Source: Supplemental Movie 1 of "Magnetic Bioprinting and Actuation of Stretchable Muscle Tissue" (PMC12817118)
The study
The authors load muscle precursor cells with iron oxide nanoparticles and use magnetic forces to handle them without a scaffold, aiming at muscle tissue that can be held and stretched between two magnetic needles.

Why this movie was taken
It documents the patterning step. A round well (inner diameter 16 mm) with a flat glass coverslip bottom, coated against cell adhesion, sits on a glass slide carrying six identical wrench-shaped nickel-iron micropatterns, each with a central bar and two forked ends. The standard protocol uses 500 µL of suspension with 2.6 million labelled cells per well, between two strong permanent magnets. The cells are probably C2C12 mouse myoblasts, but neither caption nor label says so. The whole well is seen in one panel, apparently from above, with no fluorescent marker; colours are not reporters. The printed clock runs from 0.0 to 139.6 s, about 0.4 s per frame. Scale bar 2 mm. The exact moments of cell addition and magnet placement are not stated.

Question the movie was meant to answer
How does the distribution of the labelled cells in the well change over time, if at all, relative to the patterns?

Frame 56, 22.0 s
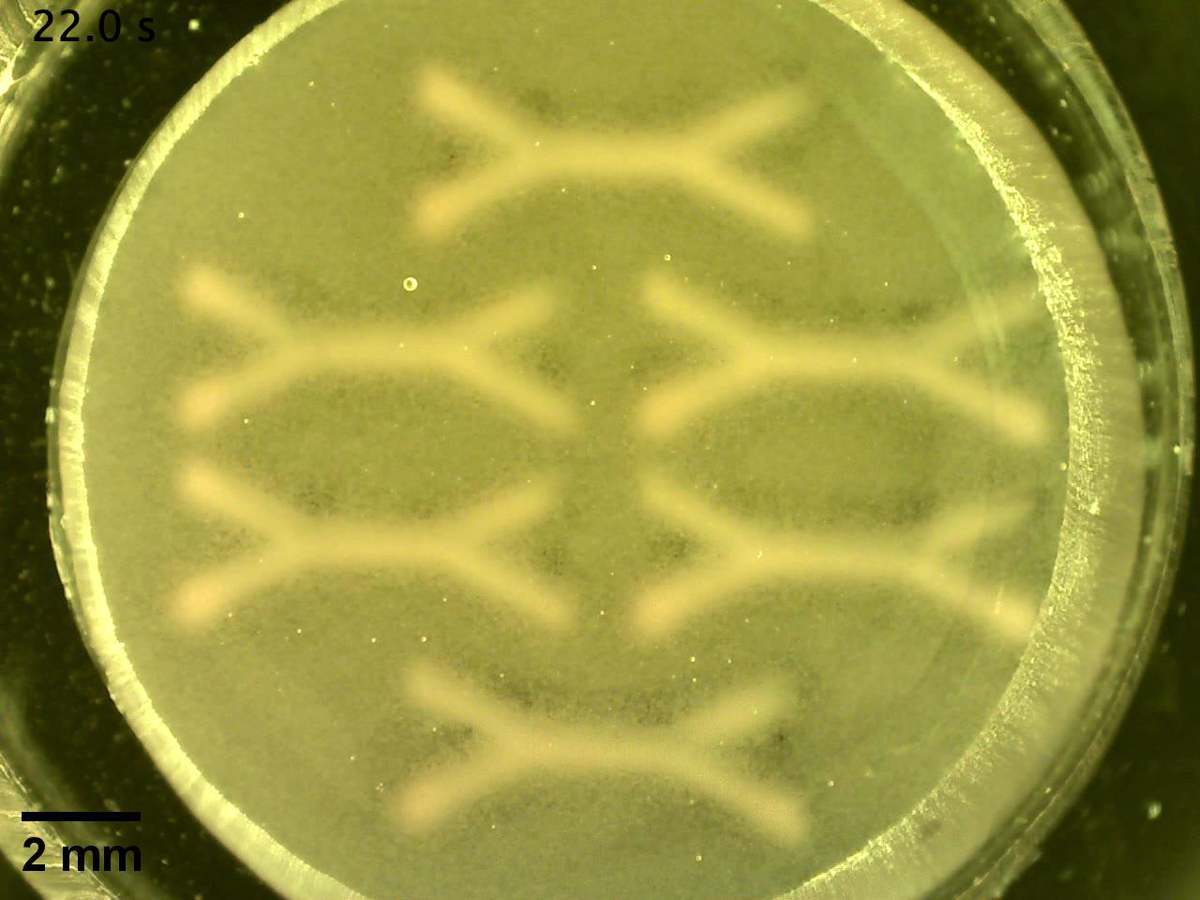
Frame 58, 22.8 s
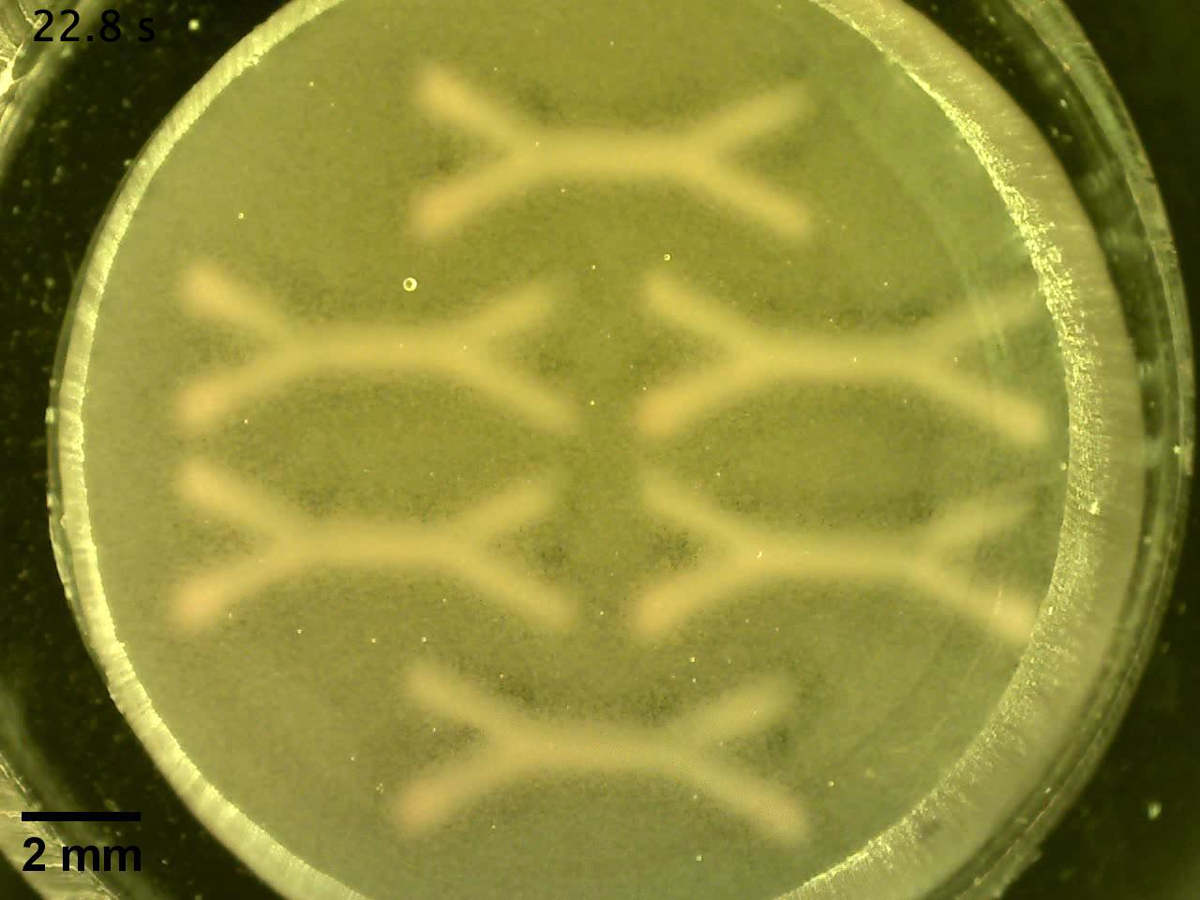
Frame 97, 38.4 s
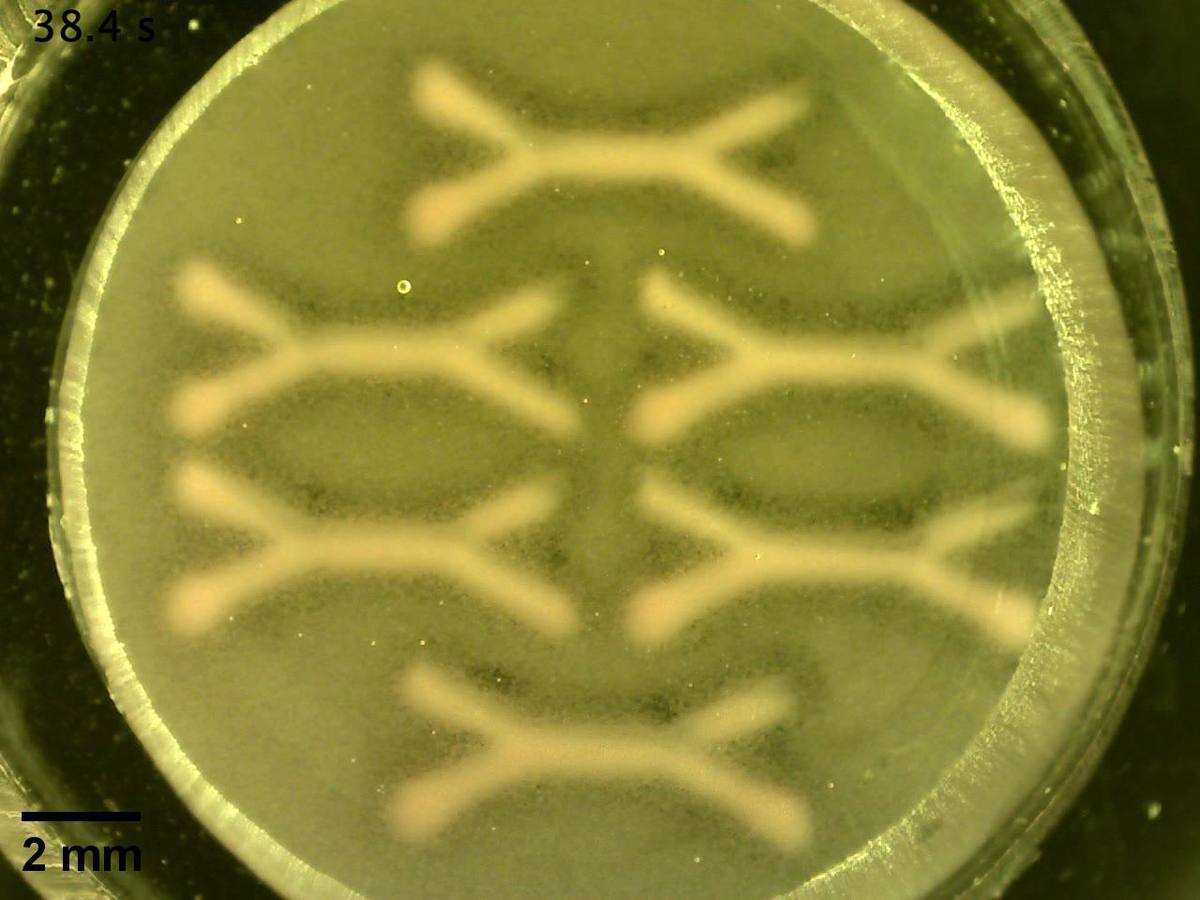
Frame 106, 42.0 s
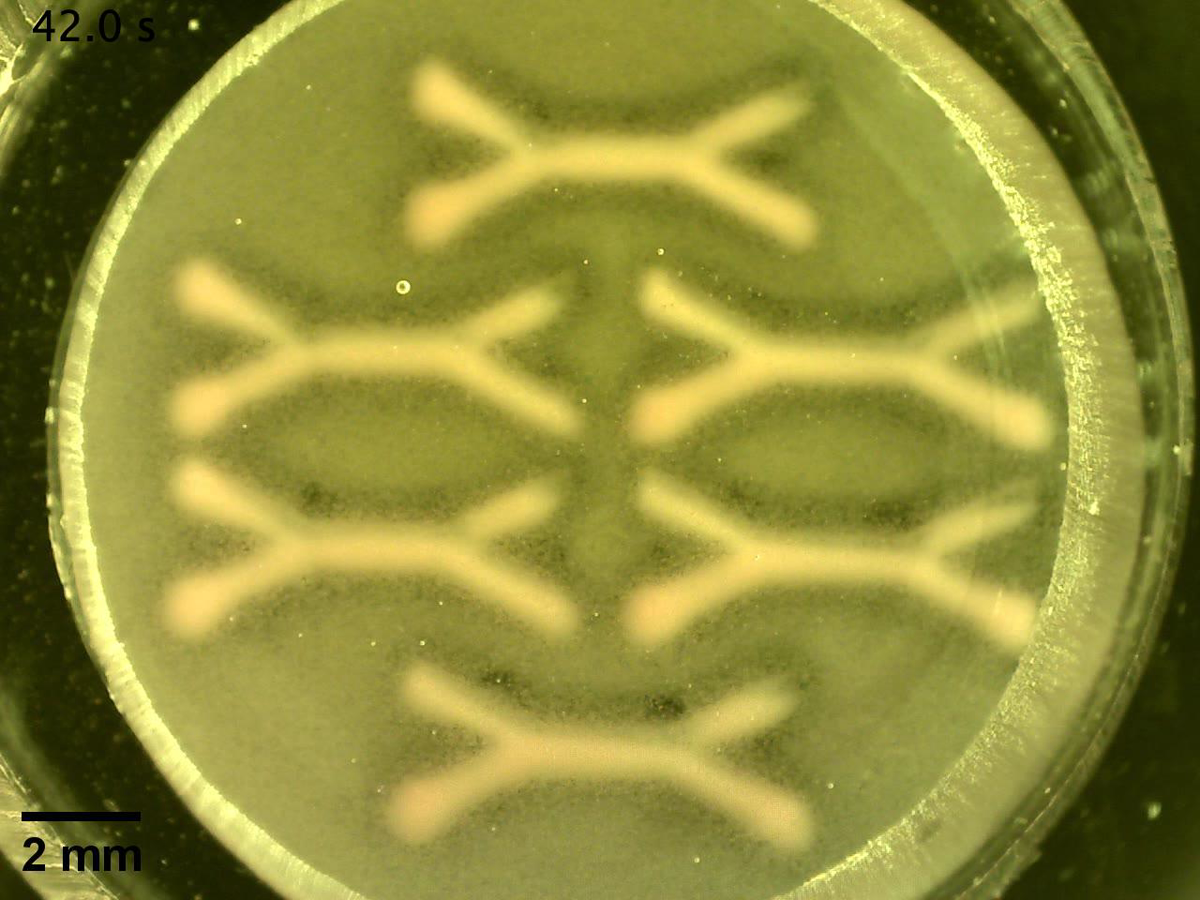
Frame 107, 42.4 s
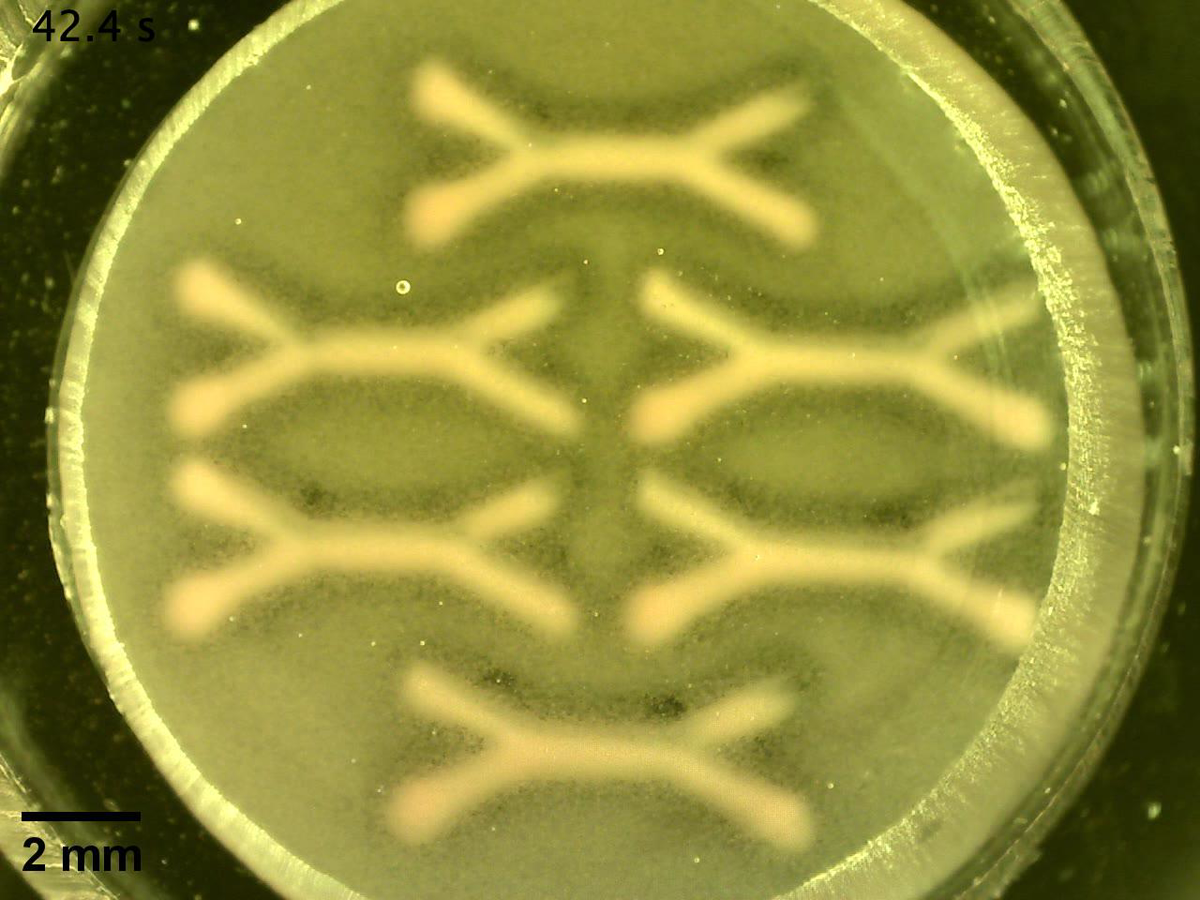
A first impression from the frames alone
Drifting specks trace a slow swirl that outlives the damping expected after pipetting. Seen: the notes follow only one ring. In the close-ups the ring moves sideways and toward the bottom wrench, while a speck on the far side of the central gap moves the same way sideways but toward the top wrench. Two other specks between them drift intermediately and one lower down barely moves sideways. Together this resembles slow rotation plus drift. By my rough reading the ring moves at about 30 µm/s around 8-12 s, about 8 µm/s around 20-40 s and about 2 µm/s late on. Established physics: swirl in a water layer about 2.5 mm deep over a no-slip floor should decay with a time constant of about 2-3 s, so a pipette remnant should be gone by about 20-25 s. Inference: something keeps driving slow flow, for example fluid dragged by cells falling toward the wrenches, density differences between drained and loaded fluid, evaporation, surface tension or lamp heating. Such flow could resupply the halos with cells.

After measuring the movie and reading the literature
Surface specks creep while cells stream faster below
In one filmed well, specks drift slowly and coherently for over two minutes, while the visible cell cloud moves about ten times faster in other directions and was seen to speed up after the pipette's swirl had died, so leftover pipetting is an unlikely cause.

First, the limits: this is one well, seen from above, with no run lacking magnets or labels and no depth information. The cause of the flow is therefore untested, and part of the apparent speeding-up could come from seeing deeper as the suspension clears.

The specks the first reader noticed are real. After removing camera drift the bubble-like ring slows from 37 µm/s to 8 µm/s at 20-30 s and 1.5 µm/s at the end, and neighbouring specks move in parallel far beyond chance. Of 111 long tracks, 95 move. The motion begins as an anticlockwise turn but soon becomes a leftward fan, so 'swirl' fits only the start. The ring slows roughly as 1/time.

The specks are poor witnesses of the cells. The fine grain of the suspension shows a faster flow. At about 8-9 s it turns clockwise at ~0.25 mm/s, opposite to the specks in 9 of 9 pairs. That rotation is gone by about 12 s, near the damping the reader quoted. A stream towards the top of the image takes over. In the same 60 windows, 58 are faster at 18-21 s than at 11-14 s, median 128 against 76 µm/s; by 36 s, 44 of 48 have slowed. Up to half the well gives no reliable reading at the peak. Specks at the same places move at about 10 µm/s; their directions are opposed early but no longer by 24-30 s. Shuffled frames almost never pass, although one looser shuffle passed 38 of 139 windows.

A damped pipette swirl should be down to a few µm/s by 20 s, so the stream is most likely driven. The reader's conclusion survives, on better evidence than the specks. An uneven magnetic pull or density differences would be strong enough by rough estimate. Heating or evaporation is less likely for the stream, but may move the surface.

I considered whether the stream feeds the tissue unevenly. Lower arms end larger in 6 of 6 patterns, but at frame 50 only 3 of 6 left arms show it, and in the top pattern most of the difference grows after the stream fades. That link is weak.

The paper describes no flow in the passages read, nor do Figures 1, 2 or 7. Convection driven by magnetically labelled cells is already known in a yeast chip, and uneven seeding by flow is known. What remains new is the measured course of the cell stream during magnetic patterning and its mismatch with the surface specks.

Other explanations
Leftover pipetting swirl: fits the grain before ~12 s; later contradicted by speed and geometry. 4% for the stream. A deeper fill (well wall 1 cm) slows damping but the observed swirl loss by 12 s argues against it.
Depth-sampling change: could exaggerate the acceleration; cannot by itself give a lasting ~130 µm/s stream. 8% as the whole account.
Evaporation, lamp heat, surface tension: against it as bulk driver, specks are about tenfold slower than the grain, whereas surface driving should be fastest at the surface; and the lamp does not switch off as the stream fades. Loss of tracer cells confounds that second point. 15-20% for the stream, ~40% for late speck creep.
Relaxing surface film: fits the 1/t slowing; but no recoil from the clockwise bulk direction was seen, specks already go anticlockwise at frames 16-18. ~35% for the creep.
Surface return branch of the bulk flow: early directions fit; opposition is lost by 24-30 s (36% of 33 pairs). ~20%.
Camera drift: excluded by reference flaws. Capillary attraction: unlikely, neighbours run parallel. Velocimetry artefact: unlikely for the field, possible for single vectors (38/139 passed one loose shuffle).

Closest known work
Nearest opened: PMC11427765 (passages): labelled yeast in a millifluidic chip, where magnetically induced convection carries cells along and spoils separation. Same: magnetic cells coupled to bulk convection. Differs: channel with through-flow; no floor patterns; no slow surface layer.
PMC6237340 (passages): flow, convection and vessel movement cause uneven cell seeding. Same: post-seeding flow. Differs: no magnets; no velocity field in the passages read.
PMC7419309 (passages): magnetotactic bacteria form self-sustained convection, measured with bacteria as tracers. Differs: swimmers aligned by torque, no net external force.
PMC13296686 (passages): magnetic bioink review; no seeding flow in the passages returned.
PMC10672830 (reference list only) cites Leong et al. 2017 on magnetophoresis with magnetically induced convection; that paper was not opened.
PMC10745660, PMC6514169: search abstracts only.
Left as new: measured cell-cloud speeds over time during magnetic tissue patterning, and the mismatch with surface specks.

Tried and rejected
A check returned nothing and was rerun. First grain velocimetry passed few windows and was rebuilt. Recoil of specks from the bulk direction: not seen. Simple exponential slowing: rejected. Grain velocities after ~40 s: discarded. Earliest window with two time lags: 0 of 249 passed, so swirl before ~9 s rests on a single lag. Uneven feeding of arms by the stream: weakened, because most of the asymmetry appears late.

